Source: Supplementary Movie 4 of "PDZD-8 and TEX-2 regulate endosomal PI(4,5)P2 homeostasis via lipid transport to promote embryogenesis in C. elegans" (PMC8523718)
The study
The authors use the C. elegans early embryo to test whether SMP-domain lipid transfer proteins (including PDZD-8 and TEX-2) and the PI(4,5)P2 phosphatases OCRL-1 and UNC-26/synaptojanin affect where the lipid PI(4,5)P2 is found in the cell.

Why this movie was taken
It compares two embryos over the period of the first division. Left column: unc-26 mutant with ocrl-1 RNAi. Right column: unc-26; DKO (also lacking pdzd-8 and tex-2) with ocrl-1 RNAi. The supplement's text swaps left and right; the labels in the frames are followed here. Top row: mCherry::PH-PLCδ1, a PI(4,5)P2 biosensor, shown inverted (dark = more signal). Middle: NMY-2::GFP, non-muscle myosin II (green). Bottom: merge. Live spinning disc confocal, equatorial plane, one image every 5 s. The top-row clock (min:s, 00:00 to 17:00) fits this interval; the clocks in the lower rows run slower and should be ignored. Stated image size 56.54 × 39.82 µm; no scale bar.

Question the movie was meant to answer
Where are PI(4,5)P2 and myosin II over time, how do the cell outline and division proceed, and do the two genotypes differ?

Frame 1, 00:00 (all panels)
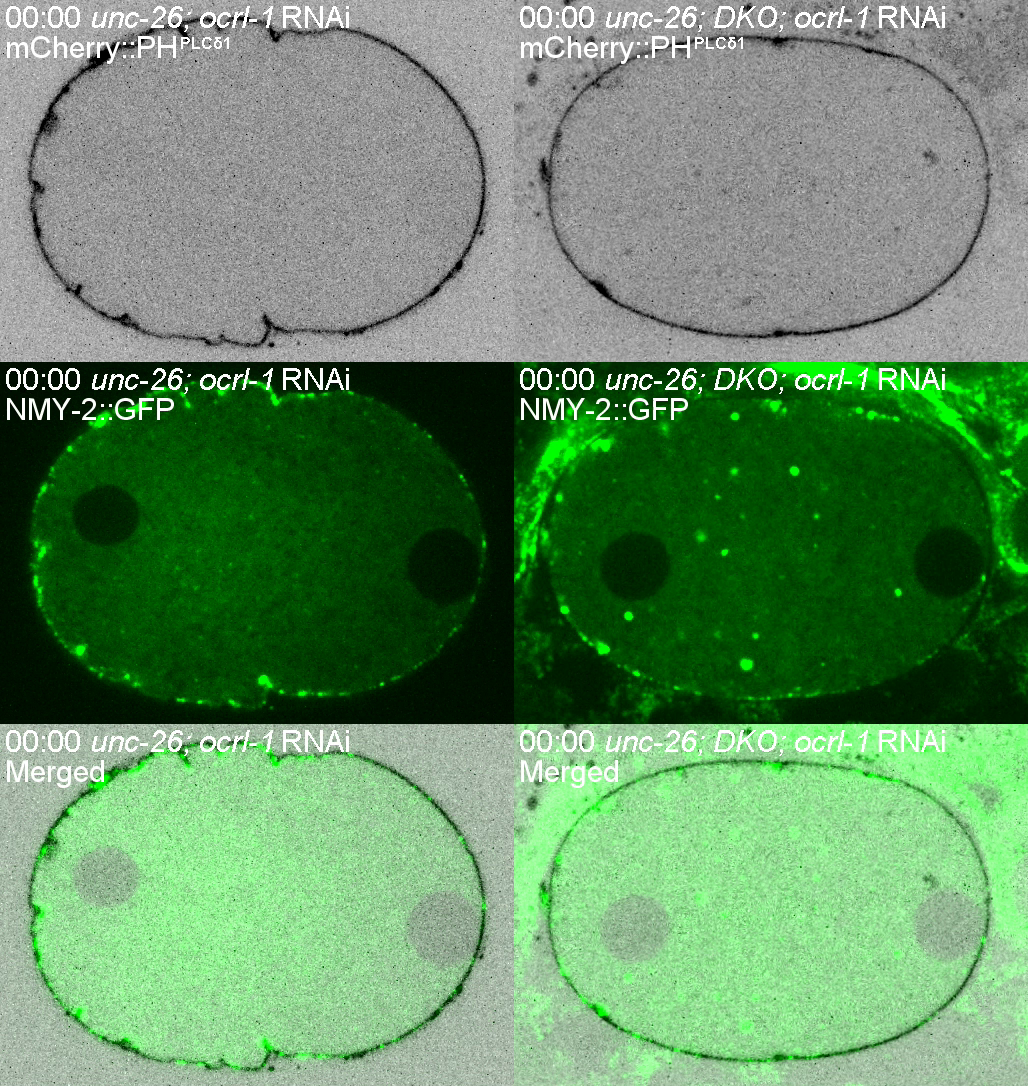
Each column is a one-cell *C. elegans* embryo with its maternal and paternal pronuclei still at opposite ends, visible as round areas that exclude NMY-2. In wild-type zygotes, a cue from the sperm centrosomes relaxes the nearby posterior cortex, and contractile actomyosin flows anteriorly, helping to segregate the PAR proteins. The pronuclei then meet, and a spindle positions the cytokinetic ring. PI(4,5)P2 normally concentrates at the plasma membrane, where it recruits actin regulators and ring components. OCRL-1 and UNC-26 dephosphorylate it, so the left embryo has reduced turnover; the right also lacks PDZD-8 and TEX-2, testing whether lipid transfer helps keep PI(4,5)P2 at the surface.

The left embryo appears to be polarizing: NMY-2 foci crowd a ruffled anterior cortex, the posterior is smoother, and paired mid-cell indentations suggest a pseudocleavage furrow. The right embryo is at a similar pronuclear stage, but its outline is smoother, with patchy cortical NMY-2. It may be slightly out of step or less contractile; one frame cannot tell.

PH-PLCδ1 still marks mainly the plasma membrane in both, darkest in folds where membrane overlaps. The right embryo also has a few faint internal clumps, one near the posterior pronucleus, possibly PI(4,5)P2-bearing membrane. Its cytoplasmic GFP-channel puncta are unidentified, and the strong surrounding signal is probably maternal tissue.

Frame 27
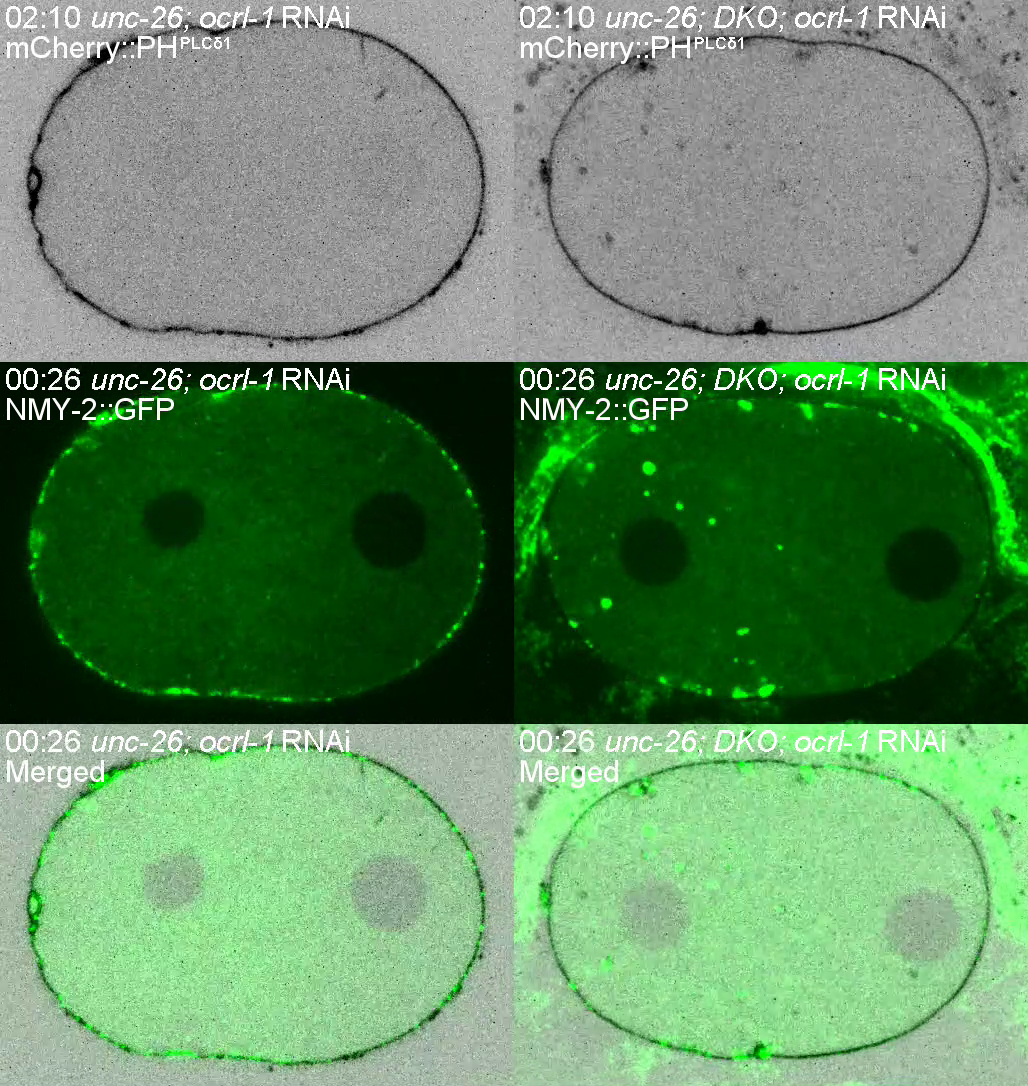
The left zygote is ending its pseudocleavage phase as its pronuclei approach each other. The furrow keeps re-forming at mid-cell until about 01:50, then relaxes to a shallow dip, and the anterior ruffles flatten. NMY-2 foci become finer and more evenly spread, reaching the posterior cortex, so contractility is probably falling. Both pronuclei have moved inward and the gap between them has shrunk by about a third. In other work, this migration depends on microtubules and dynein.

In the right zygote the pronuclei close much less distance and no deep furrow forms. NMY-2 patches lie along the anterior and middle cortex while the posterior is nearly bare, so this embryo does look polarized; it may be earlier in the cycle or slower.

PH-PLCδ1 stays mainly at the plasma membrane in both. The right embryo has more internal clumps and a cortical cluster overlapping NMY-2, perhaps folded or internalized membrane. The left has one short internal streak, and its anterior membrane loop is possibly a polar body.

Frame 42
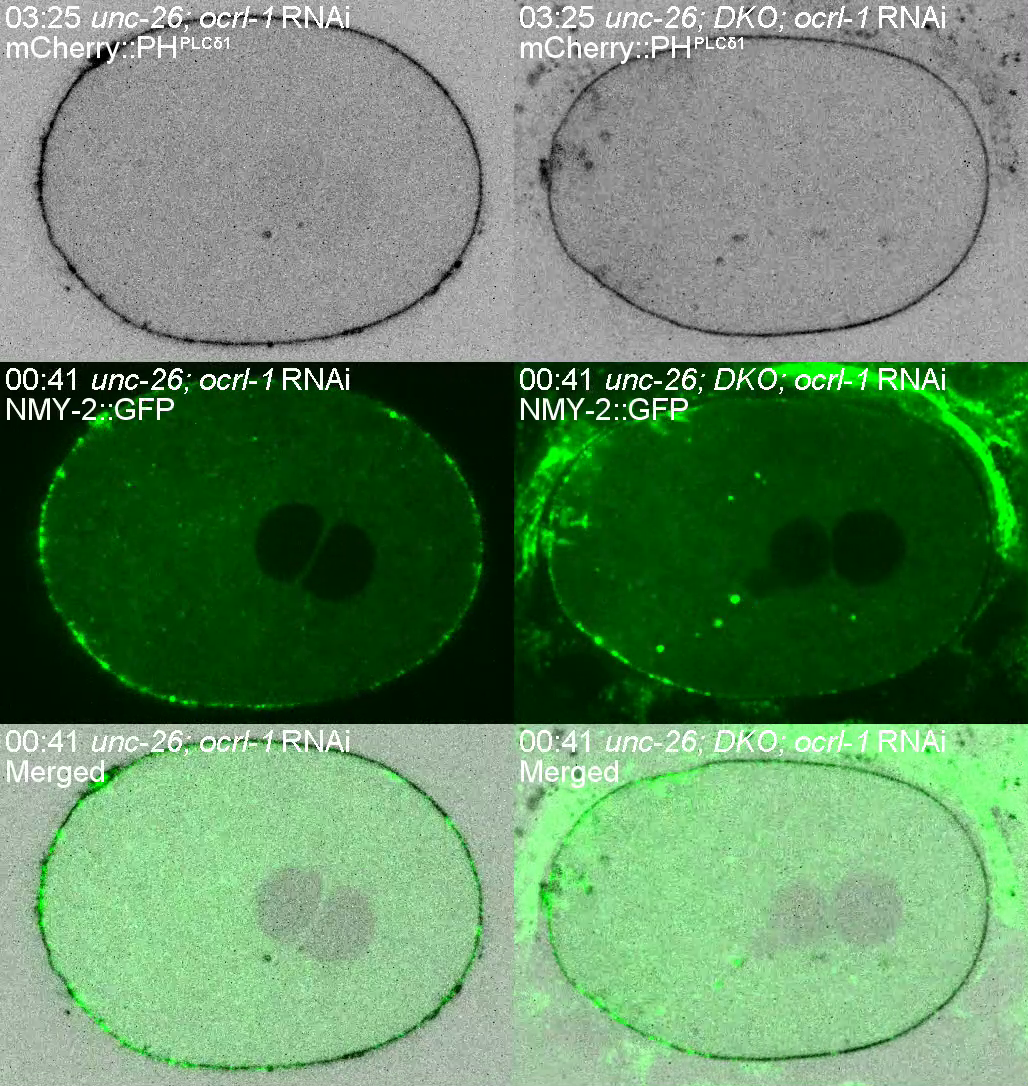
Both zygotes complete pronuclear meeting, bringing the parental genomes together in the posterior half. The maternal pronucleus makes most of the journey in a rapid late run, touching its partner by about 02:50 on the left and 03:10 on the right. This fits the known dynein-driven pull along microtubules from the sperm centrosomes (PMC5838244). The right embryo was therefore only slightly behind, so my earlier "slower" reading looks too strong. By 03:25 a smaller, dim NMY-2-poor lobe comes into view beside its maternal pronucleus. The left embryo has no such dark area around its centrosomes, so a small extra nucleus entering the focal plane is a better guess than a centrosome.

The left cortex relaxes to a smooth oval, and the furrow dip flattens. The anterior membrane loop is gone, either a fold that has opened or a polar body now out of focus. NMY-2 remains as fine foci, richer anteriorly. In the right embryo, mid-cell cortical NMY-2 patches shift anteriorly, suggesting continued cortical flow, and PH-PLCδ1 clumps gather near the anterior pole, perhaps carried with it. PI(4,5)P2 sensor still lines both plasma membranes, but internal clumps remain more numerous on the right.

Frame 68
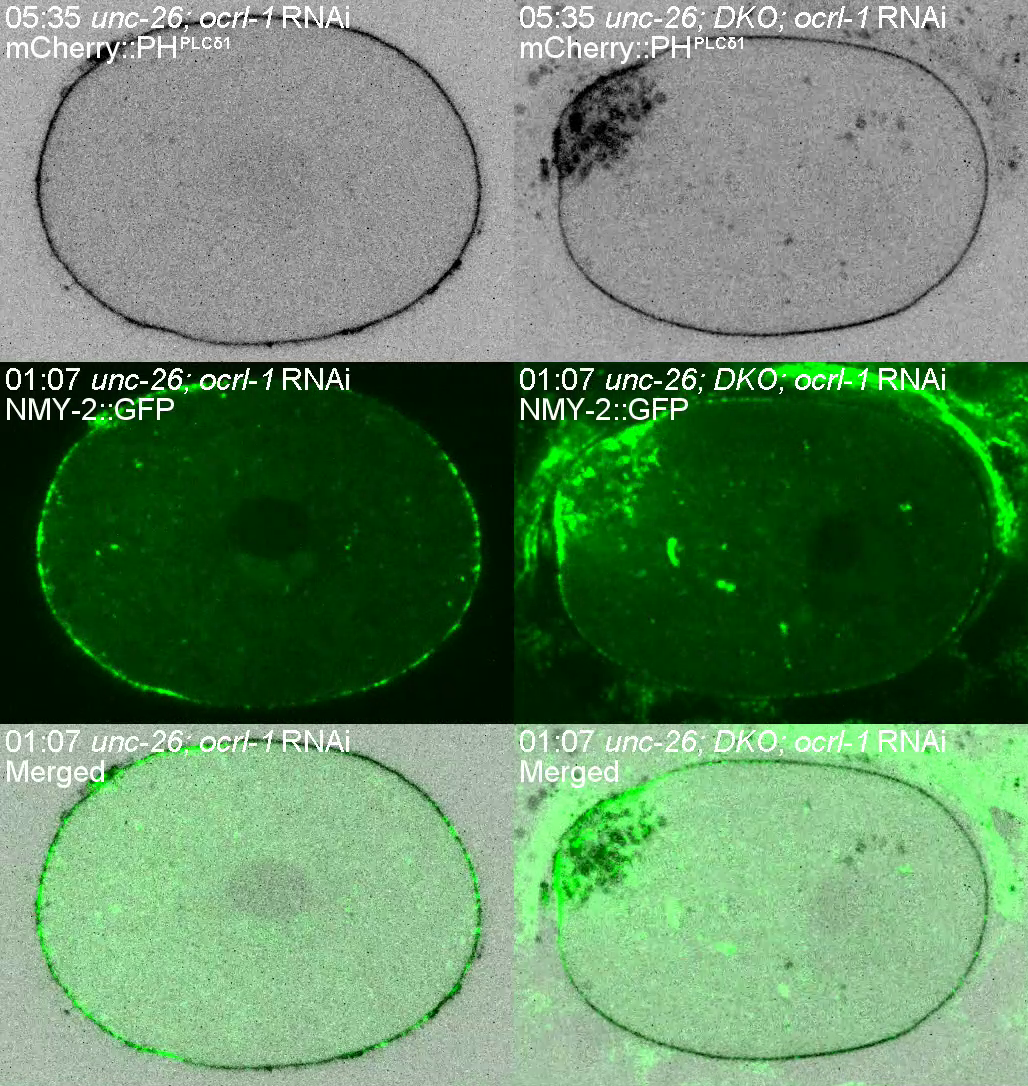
The two zygotes now diverge sharply. In the right embryo, PI(4,5)P2 builds up on internal membranes: from 03:25 the anterior PH-PLCδ1 clumps spread about fourfold in area by 04:15 and keep darkening until about 04:45, many resolving into hollow rings, so they are probably vesicles. Cortical flow might gather them, but the growth in signal makes my "carried" explanation insufficient. Lost PI(4,5)P2 clearance on endosomes is a plausible cause, though infolded plasma membrane remains possible. NMY-2 collects among them, suggesting that this misplaced lipid recruits actomyosin. From about 04:25 the cap also slides off the pole, some 5 µm by 05:35. The left interior stays almost clear.

The left pronuclei centre and turn side by side across the long axis, as in normal zygotes. The right pair does the opposite of centring: between 03:20 and 04:30 it moves about 6 µm further posteriorly, still aligned lengthwise, so centrosome positioning may be impaired. A third NMY-2-free body, about 3 µm wide, travels with it until it fades by about 04:55, so it is probably a small extra nucleus. Nuclear envelopes start to break down at about 05:00 on the left and 05:15 on the right, paternal pronucleus first, so mitotic entry is nearly synchronous.

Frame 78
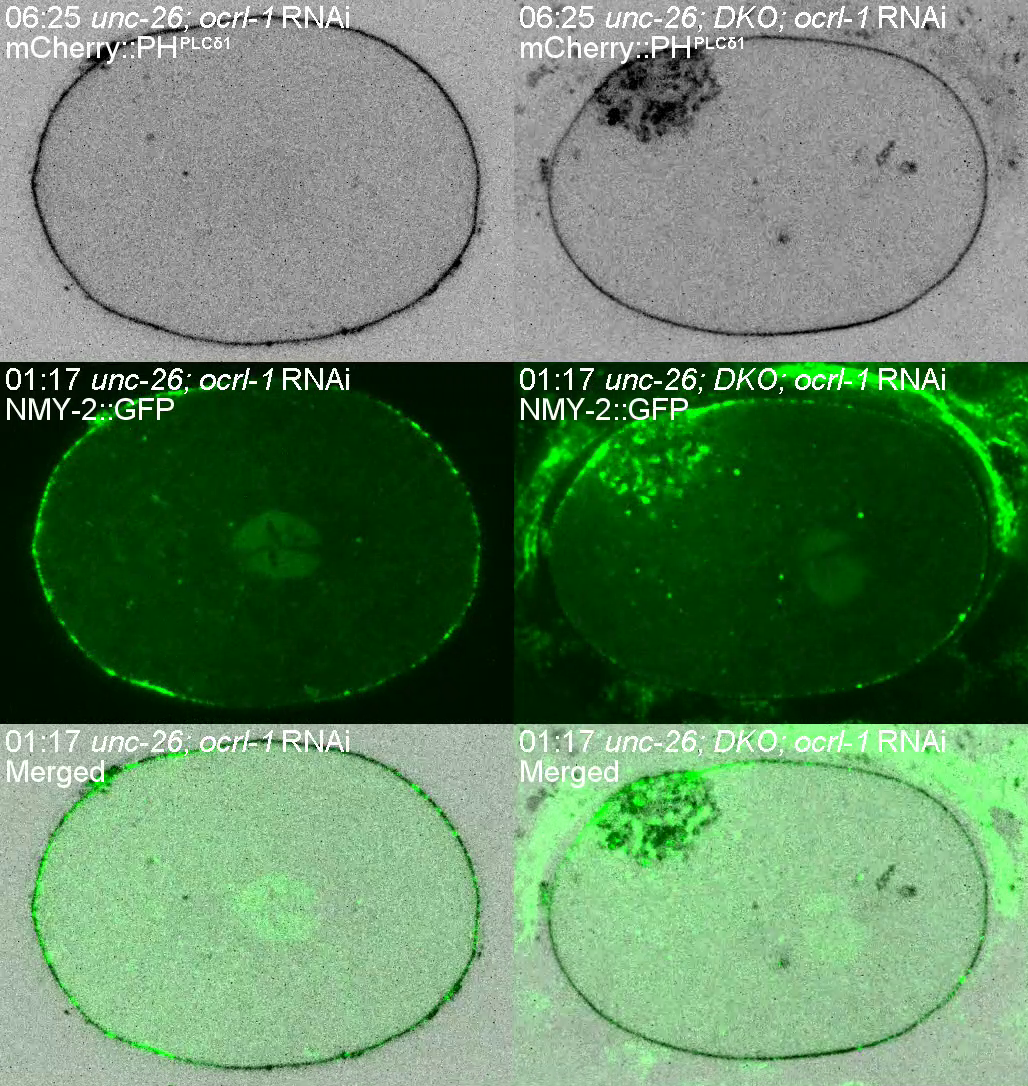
Both zygotes have now entered mitosis: NMY-2::GFP fills the pronuclear areas that excluded it, confirming loss of the nuclear barrier. One lobe of each pair fills first and the other follows by about 06:10. The signal ends up brighter than the cytoplasm, probably because yolk and organelles are excluded from the forming spindle. In the left embryo, thin dark gaps remain inside, plausibly condensed chromosomes and the last envelope between the parental sets. Its spindle lies centrally, while the right one stays posterior and its axis is unclear.

In the right embryo, the PI(4,5)P2-rich cap continues about another 6 µm along the lateral cortex and compacts. A cortical NMY-2 patch moves with it, leaving the pole depleted, so cortical tension or flow may be towing the vesicles; once formed, the spindle barely moves, arguing against whole-cell rotation. NMY-2 forms small rings within the cap, consistent with recruitment to vesicle surfaces. Hollow PH-PLCδ1 vesicles also become clearer posteriorly, so the defect is not confined to the cap. The left interior stays almost clear.

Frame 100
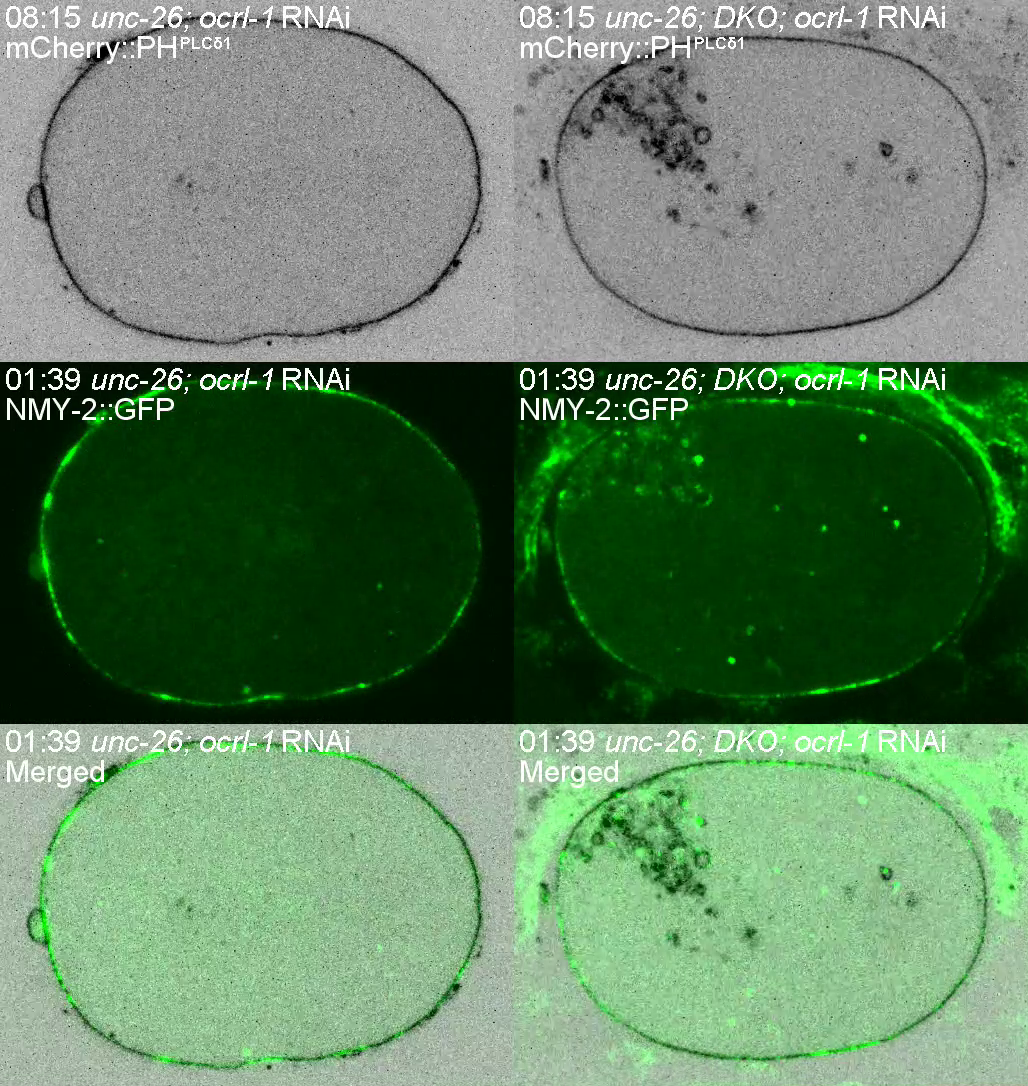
Both zygotes align their chromosomes, and the left one visibly separates them. By 06:45 a dark, NMY-2-poor plate crosses each spindle perpendicular to the long axis, so the right spindle did orient lengthwise despite its posterior position. On the left, the plate splits into two parallel bars between 07:25 and 07:35 while the spindle stretches from about 9 to 12 µm: anaphase. NMY-2 then strengthens on the left anterior cortex, and by 08:15 one lateral side dips inward at mid-cell, probably the first furrowing. The right spindle fades and briefly returns around 07:05-07:10, so it is drifting through focus and its anaphase cannot be timed; its cortex gains a lateral NMY-2 band but has not clearly indented.

In the right embryo, PH-PLCδ1 vesicles gather on both sides of the spindle, and after 07:15 the two groups move from about 14 to 17 µm apart, suggesting that they ride with the separating centrosomes. NMY-2 in the cap dims from about 06:50, to roughly a quarter by 08:15, while its PI(4,5)P2 signal persists, so lipid alone does not hold myosin there. Some hollow vesicles still carry NMY-2 rings. From about 07:55 the cap loosens and streams inward.

The left anterior membrane loop, seen at this pole earlier, could be a polar body or a bleb.

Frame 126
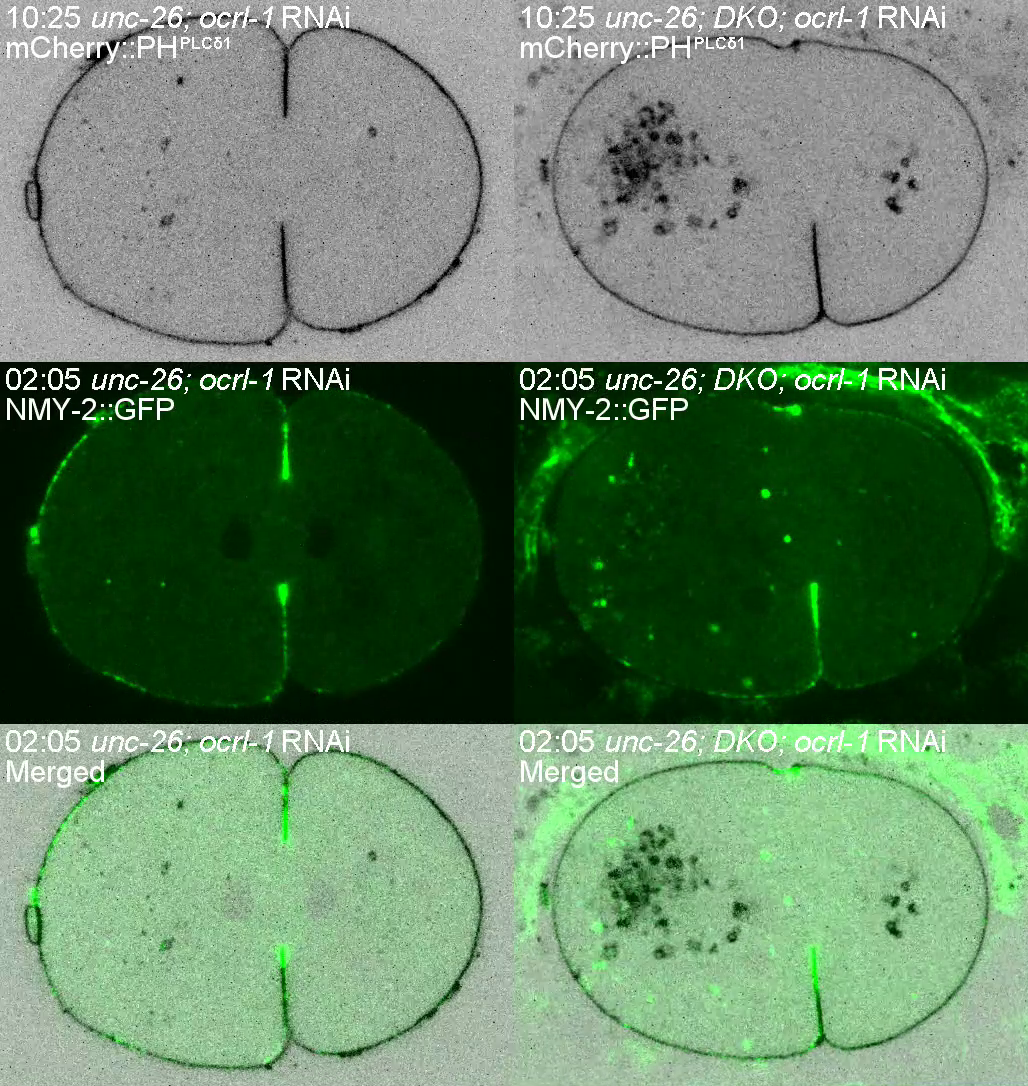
Cytokinesis is under way in both zygotes. In the left embryo, opposing furrows progress steadily: one side leads, the other indents by about 09:00, and by 10:25 only about a third of the width remains open. NMY-2 concentrates at both tips, where the ring constricts. PI(4,5)P2 sensor lines the paired new membranes, and round NMY-2-free areas on either side are re-forming nuclei.

The right furrow starts some 40 s later. One side ingresses quickly after 09:20, while the opposite side holds only a shallow, NMY-2-rich dip. One-sided ingression is normal in this zygote, where the second side typically lags by about 100 s (PMC12013513), so this alone is not a defect. The leading furrow lies more posteriorly, fitting the displaced spindle.

The right vesicle cap leaves the cortex and rounds up inside the anterior half with little NMY-2 on it, leaving most puncta behind; myosin is thus probably not needed to hold it together. The posterior group gains vesicles. Faint puncta become more numerous on the left too, but cover less than a tenth of the area.

